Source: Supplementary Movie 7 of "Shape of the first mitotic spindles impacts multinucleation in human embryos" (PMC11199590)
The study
The authors film donated, frozen-thawed human two-pronuclear zygotes through early divisions, using chemical live dyes instead of injected DNA or mRNA, and ask how spindle form and chromosome behaviour relate to the nuclei formed afterwards.

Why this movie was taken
It is an example used to follow chromosomes through the first mitosis of one human embryo, with no genetic manipulation. SPY505-DNA marks DNA and SPY650-Tubulin marks microtubules; the frames carry no colour key, but green appears to be DNA and magenta tubulin. Cytoplasmic granules also take up both dyes, so scattered bright spots are not necessarily spindle parts. Single panel, a 3D view from confocal stacks (60 planes, 1.25 µm apart) rendered in Imaris; magnification and viewing angle may change during the movie. Stacks were taken every 10–20 min, but no clock or scale bar is seen in the frames checked, and whether each movie frame is one time point is unsure. The exact start and end stages are also uncertain.

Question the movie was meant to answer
How do the chromosomes behave during the first division of this embryo, and where does the DNA end up?

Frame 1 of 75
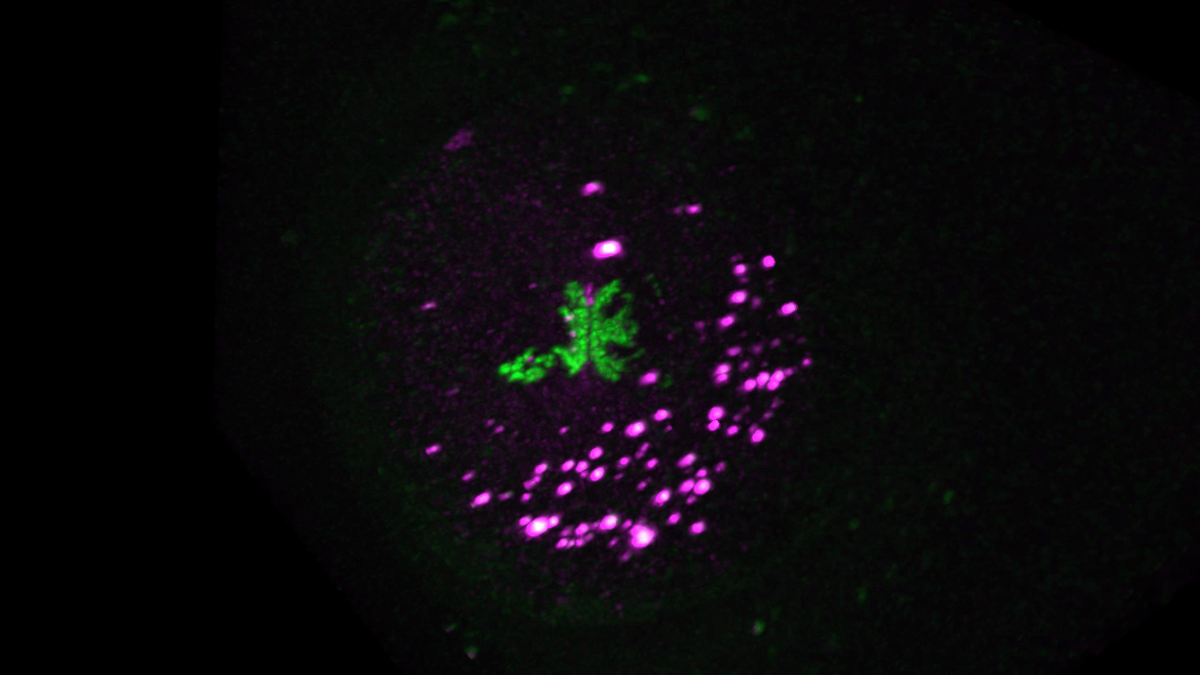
This is a human zygote entering its first mitosis. It starts with two pronuclei, one maternal and one paternal, whose chromosomes condense, are released when the envelopes break down, and must be captured by one microtubule spindle, aligned, and shared between two daughter cells. Other work shows that this division is slow and error-prone in human embryos. Chromosomes that never join the main group can lag or be left behind, and may form extra nuclei. The live dyes allow each chromosome group to be followed from spindle assembly to the nucleus it forms.

The pronuclear envelopes have probably already broken down, because SPY505-DNA marks condensed, separately visible chromosome arms with no round nuclear outline. Most chromosomes form two flanking masses along a narrow seam, their arms splayed outward, and faint SPY650-Tubulin signal lies in that seam. This suggests prometaphase, with a small spindle forming between the masses. They could be the two parental genomes, or one ring of chromosomes around the spindle seen side-on; the dye cannot tell. Outward-pointing arms argue against anaphase, when arms normally trail toward the midzone. A separate cluster sits to one side, barely connected to the main group and apparently not yet congressed. The bright tubulin-channel spots crowding one side of the cytoplasm are probably dye-loaded granules, not spindle poles.

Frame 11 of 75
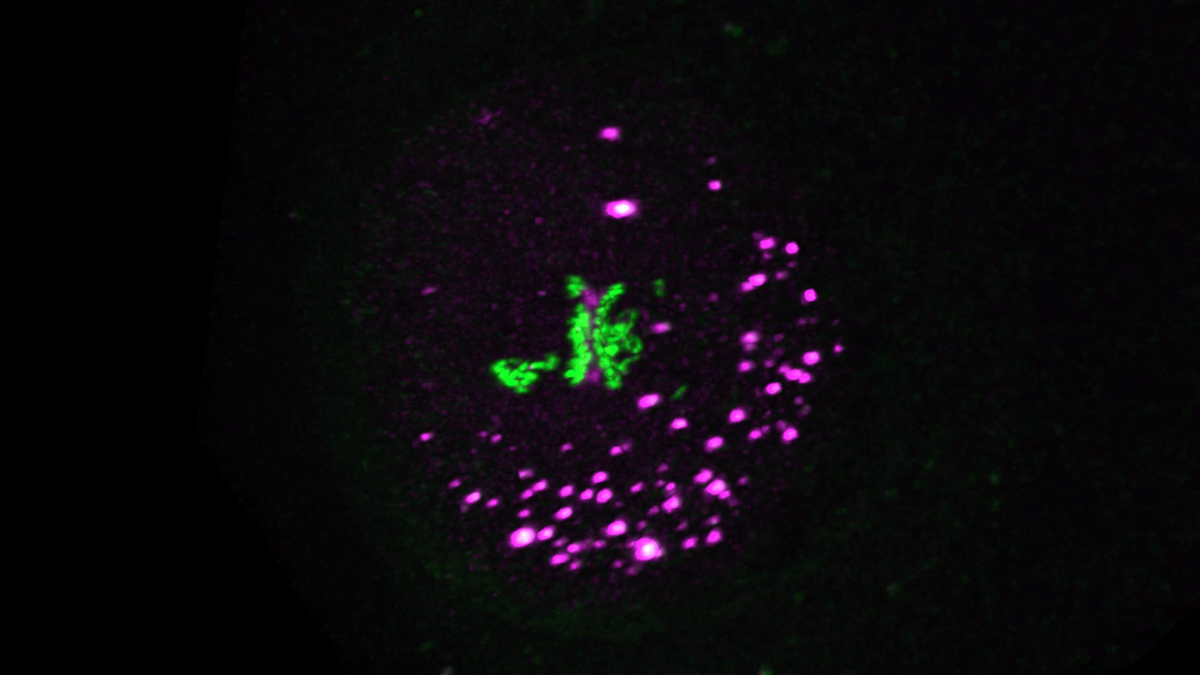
The zygote is still in prometaphase, building a spindle among chromosomes that have not yet aligned. SPY650-Tubulin now stands out along the seam and at both ends of it, which suggests a small spindle whose long axis runs between the two chromosome masses. The chromosomes therefore line its flanks instead of gathering across its middle. The masses look denser, with thicker, better-defined arms, probably from continued condensation and microtubule capture, though a brighter rendering could add to this.

The side cluster has not been brought in. It keeps about the same size and distance from the main group but has lost contact with it, its tapering end of one or two chromosomes now stopping at a narrow gap. A smaller clump has also come away from one end of the nearer mass. Probably few or no spindle microtubules hold either of them productively. Two small DNA-positive bodies on the opposite side, faint at the start, are now clearer. They lack the strong tubulin-channel signal of the granules, so they are probably single uncaptured chromosomes. No sister separation is visible.

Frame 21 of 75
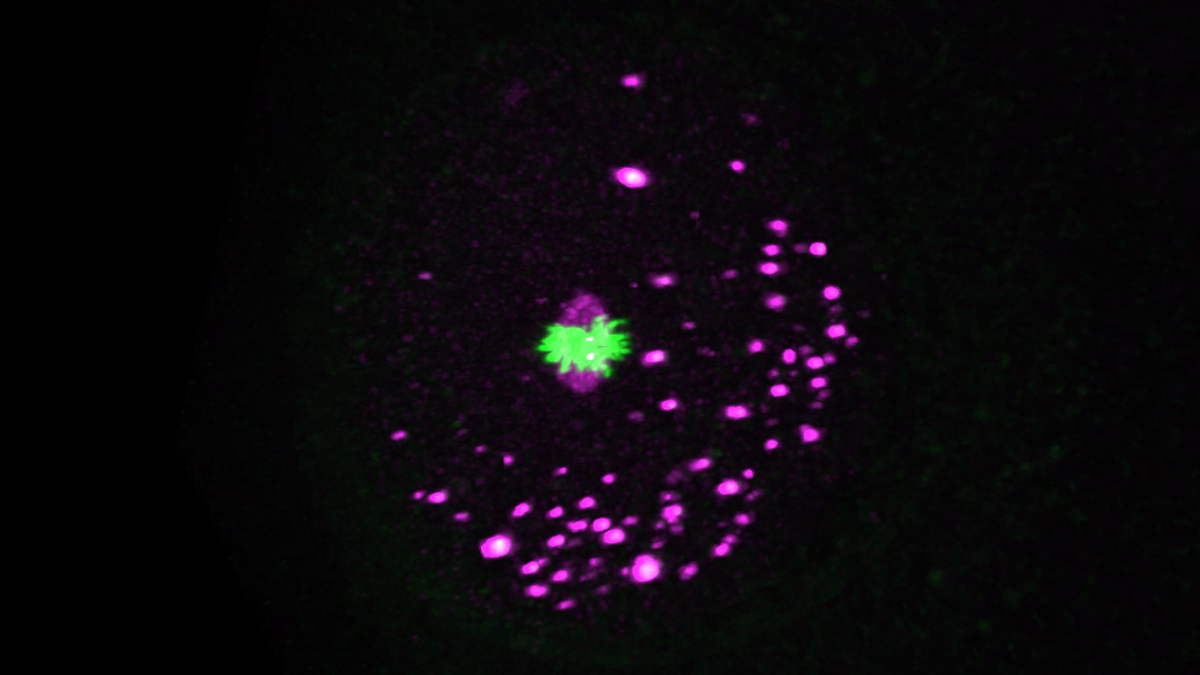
The zygote has captured its outlying chromosomes and gathered them across a bipolar spindle, moving from prometaphase to a metaphase-like state. SPY650-Tubulin now forms broad, rounded caps on both sides of the chromosomes, confirming the axis inferred earlier. In one step between stacks the spindle grew while the side cluster drew in and joined the nearer mass, making it bulkier; the smaller clump at that mass's end now sits against it too. In the next step the two masses merged into one thick band across the spindle's middle, and they have since held there with only small changes in their splayed arms.

Such a complete capture suggests that kinetochores in the cluster engaged microtubules and were pulled inward, although the transport itself was too fast to resolve here. The two small DNA-positive bodies disappear in the same step as the cluster; they may have joined the plate or become hidden.

The band is still thick and ragged, so alignment may be incomplete. No sister separation is visible, consistent with the spindle checkpoint still delaying anaphase. Parental genomes cannot be told apart within it.

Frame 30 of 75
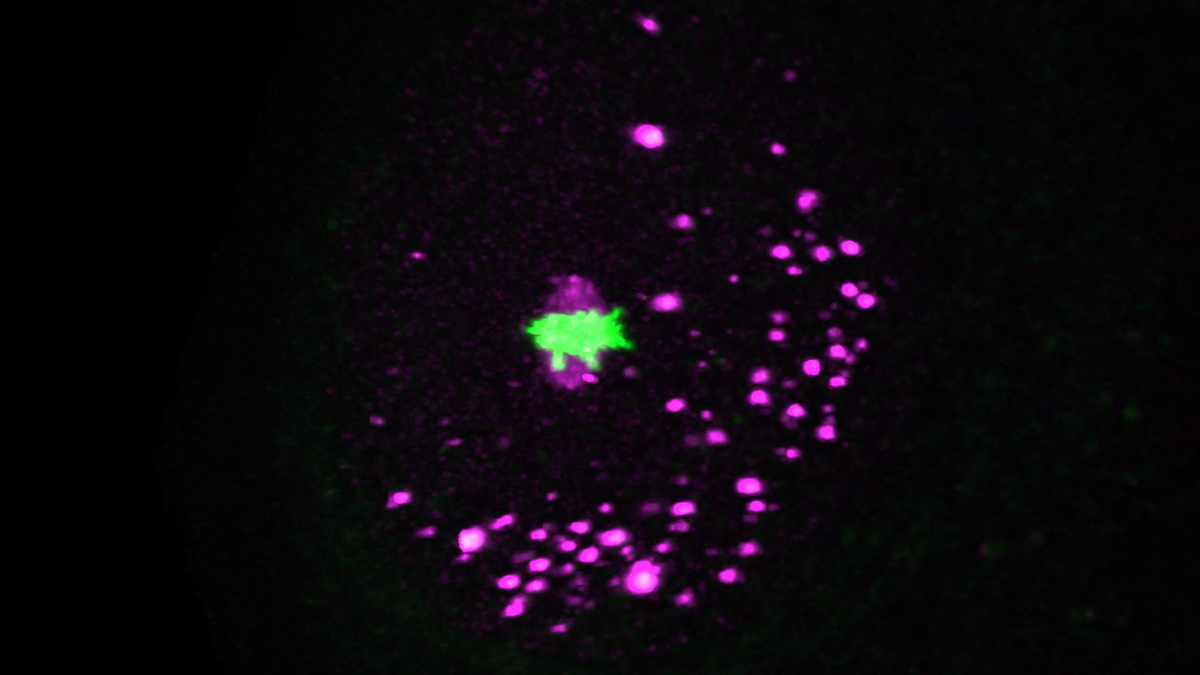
The zygote is still aligning its chromosomes, and the metaphase plate is becoming more orderly without separating. Over three successive stacks the SPY505-DNA band flattens and sharpens along one face, where most of the splayed arms have drawn into the plate, as expected if kinetochores are gaining balanced pulls from both poles. The band as a whole is not yet clearly thinner. The SPY650-Tubulin caps stay on both sides, so the spindle remains bipolar while its chromosomes rearrange.

Alignment is uneven. On the opposite face, two stubby DNA projections become distinct and persist, pointing into the spindle toward that pole. They could be chromosomes still attached mainly to one pole, or just long arms of aligned chromosomes; without a kinetochore marker the two cannot be told apart. A slight change in viewing angle could also expose them.

The bright spot over the plate slides off its edge and now looks like a tubulin-channel granule passing the spindle, not a pole or a lost chromosome. The checkpoint is probably still holding anaphase back.

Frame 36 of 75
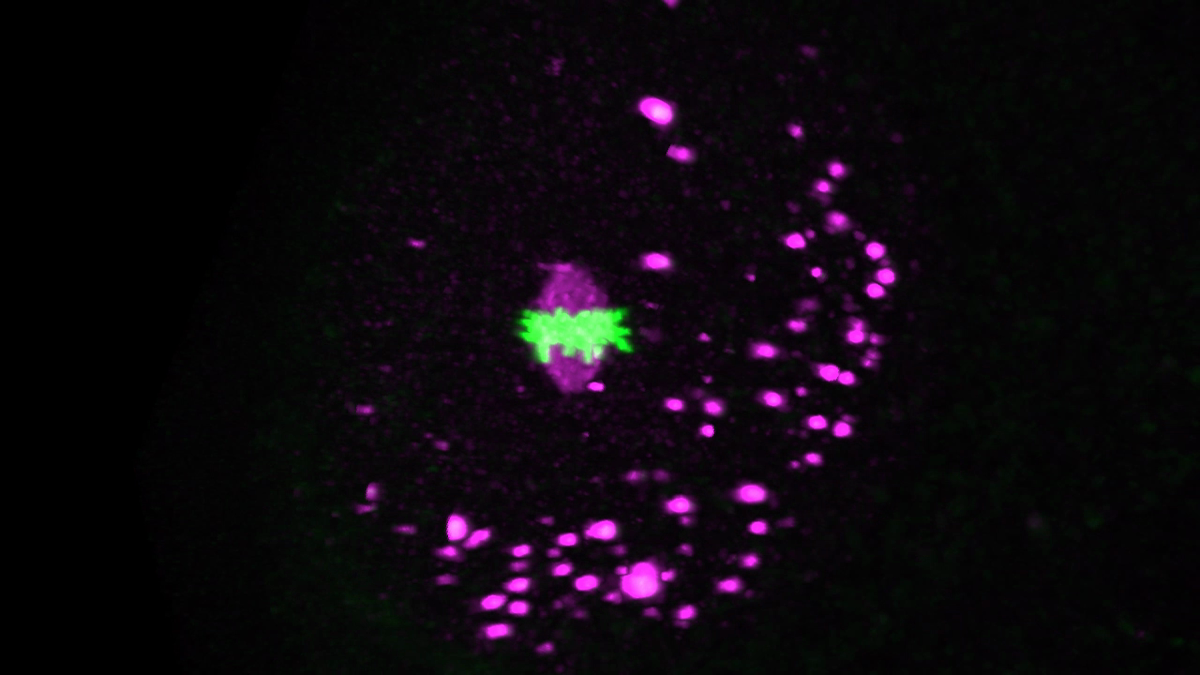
The zygote is refining its metaphase: the spindle matures while the chromosomes settle more tightly at its equator. SPY650-Tubulin now fills two tapering half-spindles. They seem to reach further from the plate, but the view is slowly enlarging, and once that is allowed for the spindle is only about 5% longer. A small gain could reflect more microtubules and kinetochore fibres pushing the poles apart.

The SPY505-DNA plate has thinned by roughly a fifth even after the same allowance. The two stubby projections shorten toward it, leaving a row of short tips along that face. This favours late-aligning chromosomes or arms being drawn in, but their identity is still unproven. Arms still splay from the plate's rim, beyond the main microtubule bundle.

These changes come in two steps, each a new stack, with almost static chromosomes and a slowly turning, enlarging view between them. No sister separation or stray chromosome is visible, so anaphase has not begun. The checkpoint may still be active, or only just satisfied.

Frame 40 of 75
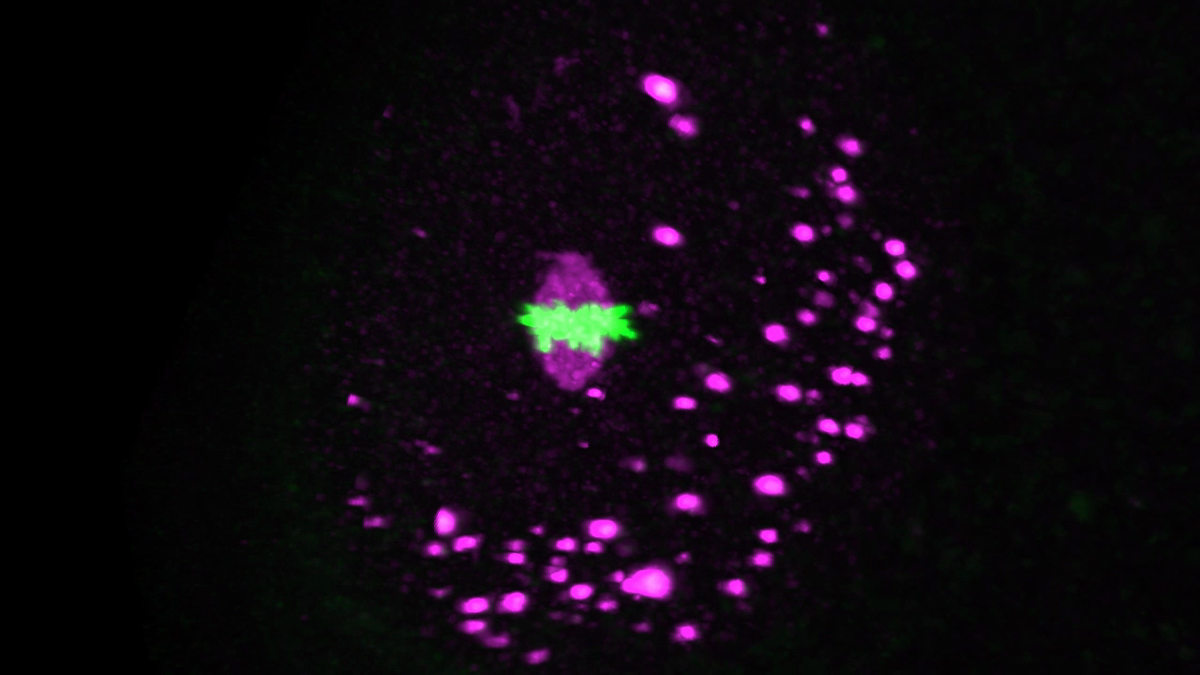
The zygote is holding at metaphase, with its chromosomes pulled slightly further into line and no sign that the sisters have come apart. The chromosomes and spindle keep the same form for most of the interval while the view turns and enlarges, then change in one small step, as stacks last three or four frames each. In that step the stubby SPY505-DNA projections shorten again and merge into a more even fringe, which adds to the case for late-aligning chromosomes or arms being drawn in. Arms at the plate's rim still splay outward.

SPY650-Tubulin still fills both half-spindles, and the spindle is no longer than before once the enlargement is allowed for. One end tapers while the other stays blunter, so its microtubules may be less tightly focused; companion movies from this study also include human zygote spindles with a defocused pole.

The plate remains a single band with no stray chromosome visible. Anaphase is probably still restrained by the checkpoint or awaiting enough cyclin B and securin loss.

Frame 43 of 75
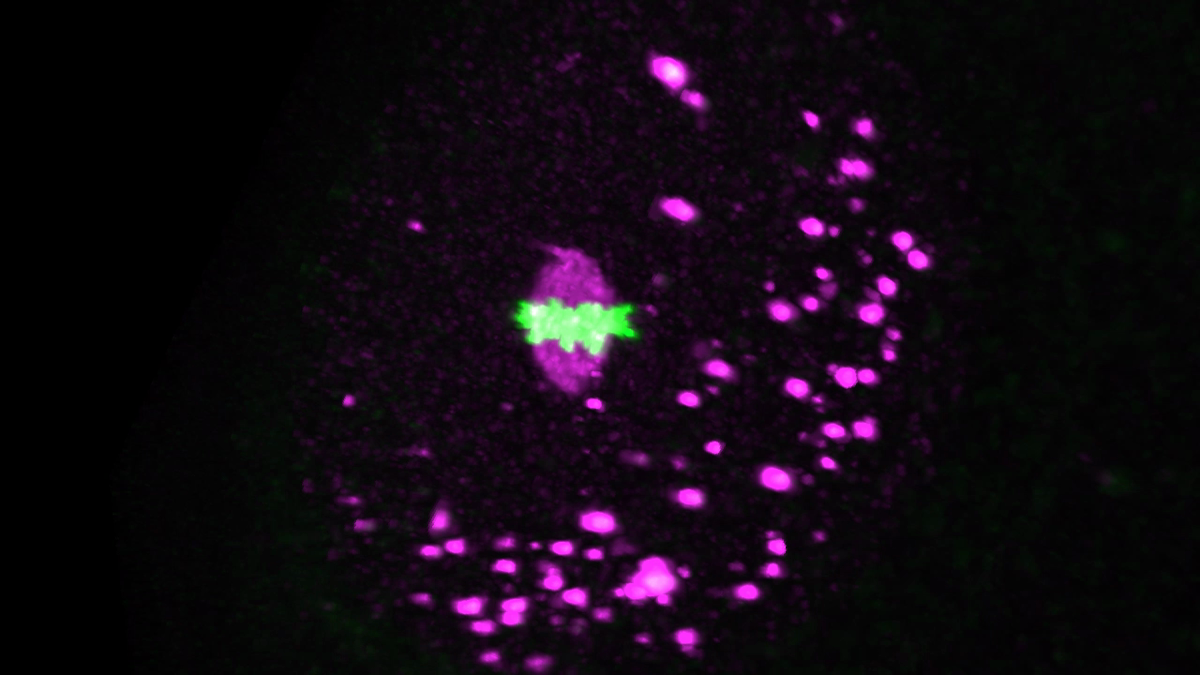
The zygote is still in metaphase, with its chromosomes held at the equator of a bipolar spindle and no sign that the sisters have separated. The plate and spindle keep their form until one small step at the end of the interval, when the granules also rearrange slightly, so this is probably a new stack.

In that step SPY650-Tubulin is a little stronger where it overlaps the chromosomes, and the spindle is at most slightly longer. More kinetochore fibres could account for both, but so could brightness or viewing angle. The blunter pole keeps a wisp of tubulin signal slanting off to one side, consistent with loose focusing there.

Short SPY505-DNA tips still project from one face of the plate, and arms still splay at its rim, so the fringe has not evened out further, as I had suggested. With no chromosome visibly stranded, the wait is not explained by an obvious outlier; a few unsatisfied kinetochores, too small to see here, could still be delaying anaphase.

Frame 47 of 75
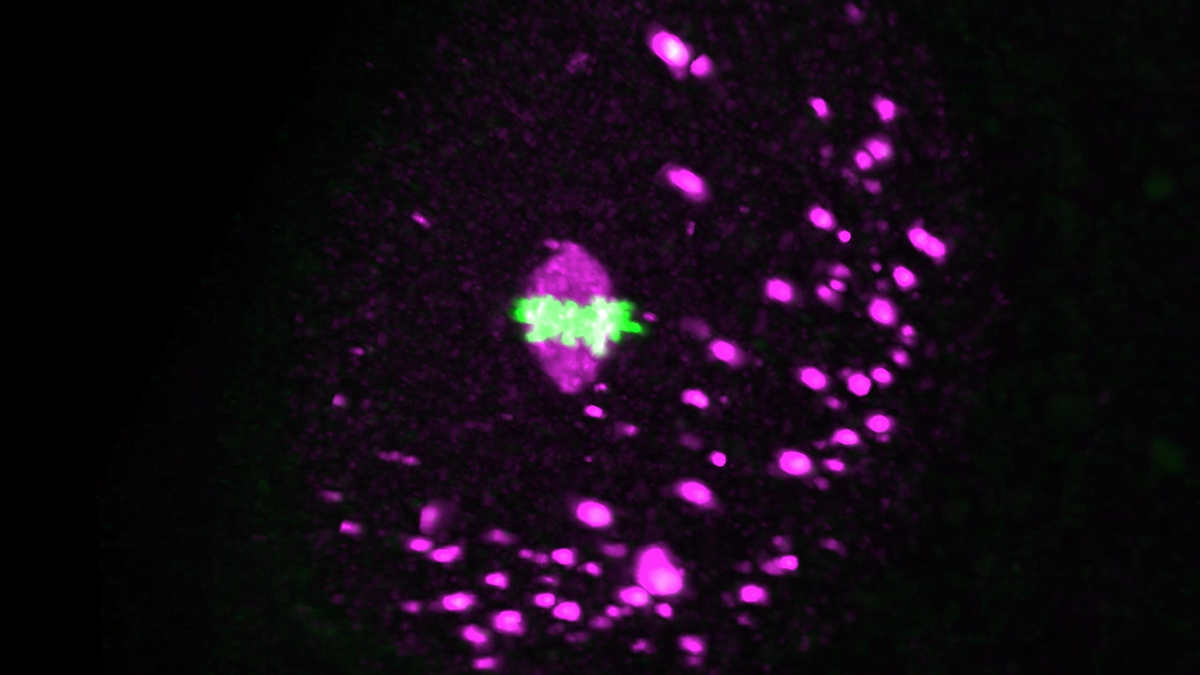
The zygote is still in metaphase: its chromosomes shift within the plate, but the sisters have not separated. Only the view changes until one step at the end of the interval, when the chromosome arms and granules rearrange together. This fits a new stack every three or four frames.

In that step most of the short SPY505-DNA tips on one face become less distinct, leaving one brighter stub near the end of the plate. At that end, the forked rim arms become a single point reaching slightly further out. Since some arms draw in while others extend, chromosomes are probably oscillating or their arms swinging under balanced pulls, rather than steadily tightening into line.

SPY650-Tubulin keeps the spindle at about the same length. The slanting wisp at the blunter pole is shorter and the pole rounder, perhaps from better focusing or just microtubule turnover. The spindle looks ready, so anaphase is probably still awaiting full checkpoint release or enough cyclin B and securin loss.

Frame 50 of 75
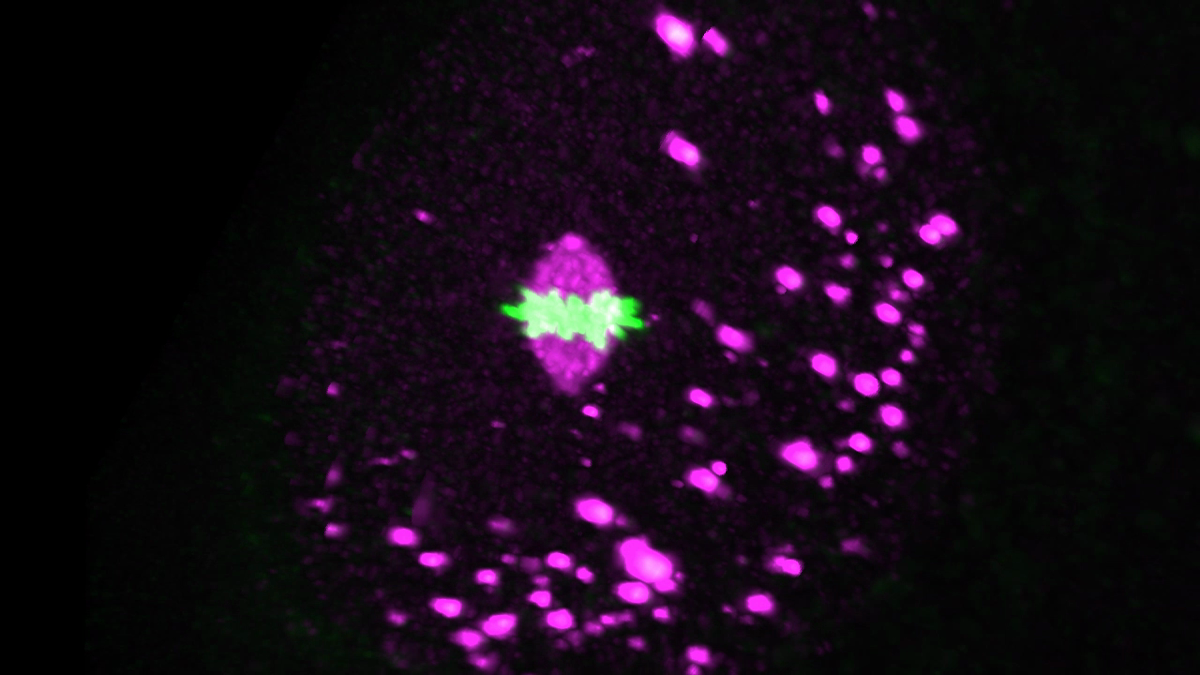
The zygote is still in metaphase, with the spindle becoming more symmetrical around a more even plate and the sisters not yet separating. The chromosomes keep their form until one step at the end of the interval, when granules also rearrange, so this is probably a new stack.

In that step SPY650-Tubulin at the blunter pole draws into a tapered tip with a small bright spot, and the slanting wisp is gone. This supports better focusing over simple turnover, although a dye-loaded granule lying over the pole could make the spot. The spindle is about the same length, so there is no anaphase elongation.

The bright SPY505-DNA stub merges into the fringe, while arms at one rim extend outward and those at the other fork again. This fits centromeres held near the equator while arms outside the main microtubule bundle swing freely. No chromosome is visibly stranded, so the remaining delay is probably regulatory or due to attachment faults too small to see.

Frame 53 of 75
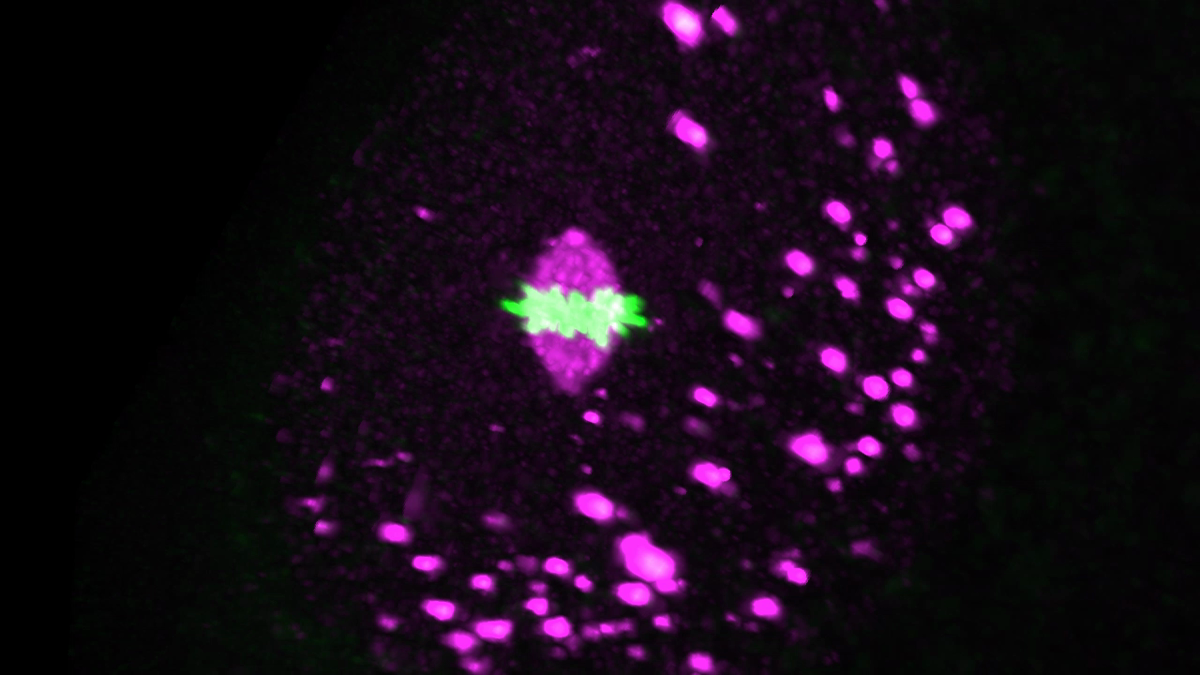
The zygote shows no new mitotic step here: the chromosomes remain in one metaphase plate across a bipolar spindle, and the sisters have not visibly separated. The plate, its splayed rim arms and the spindle keep the same form while the spindle and granules shift smoothly together, as expected from a slowly turning view of a single stack. The interval therefore probably adds no biological time, and cannot be counted as a longer metaphase delay.

The turn does offer a slightly different angle. The small bright SPY650-Tubulin spot stays at the tip of the recently tapered pole, which weakly favours microtubules focused there over a granule lying in front or behind, though the rotation is too small to exclude a granule close to the pole. No separate SPY505-DNA body comes into view beside the plate, so there is still no sign of a stranded chromosome.

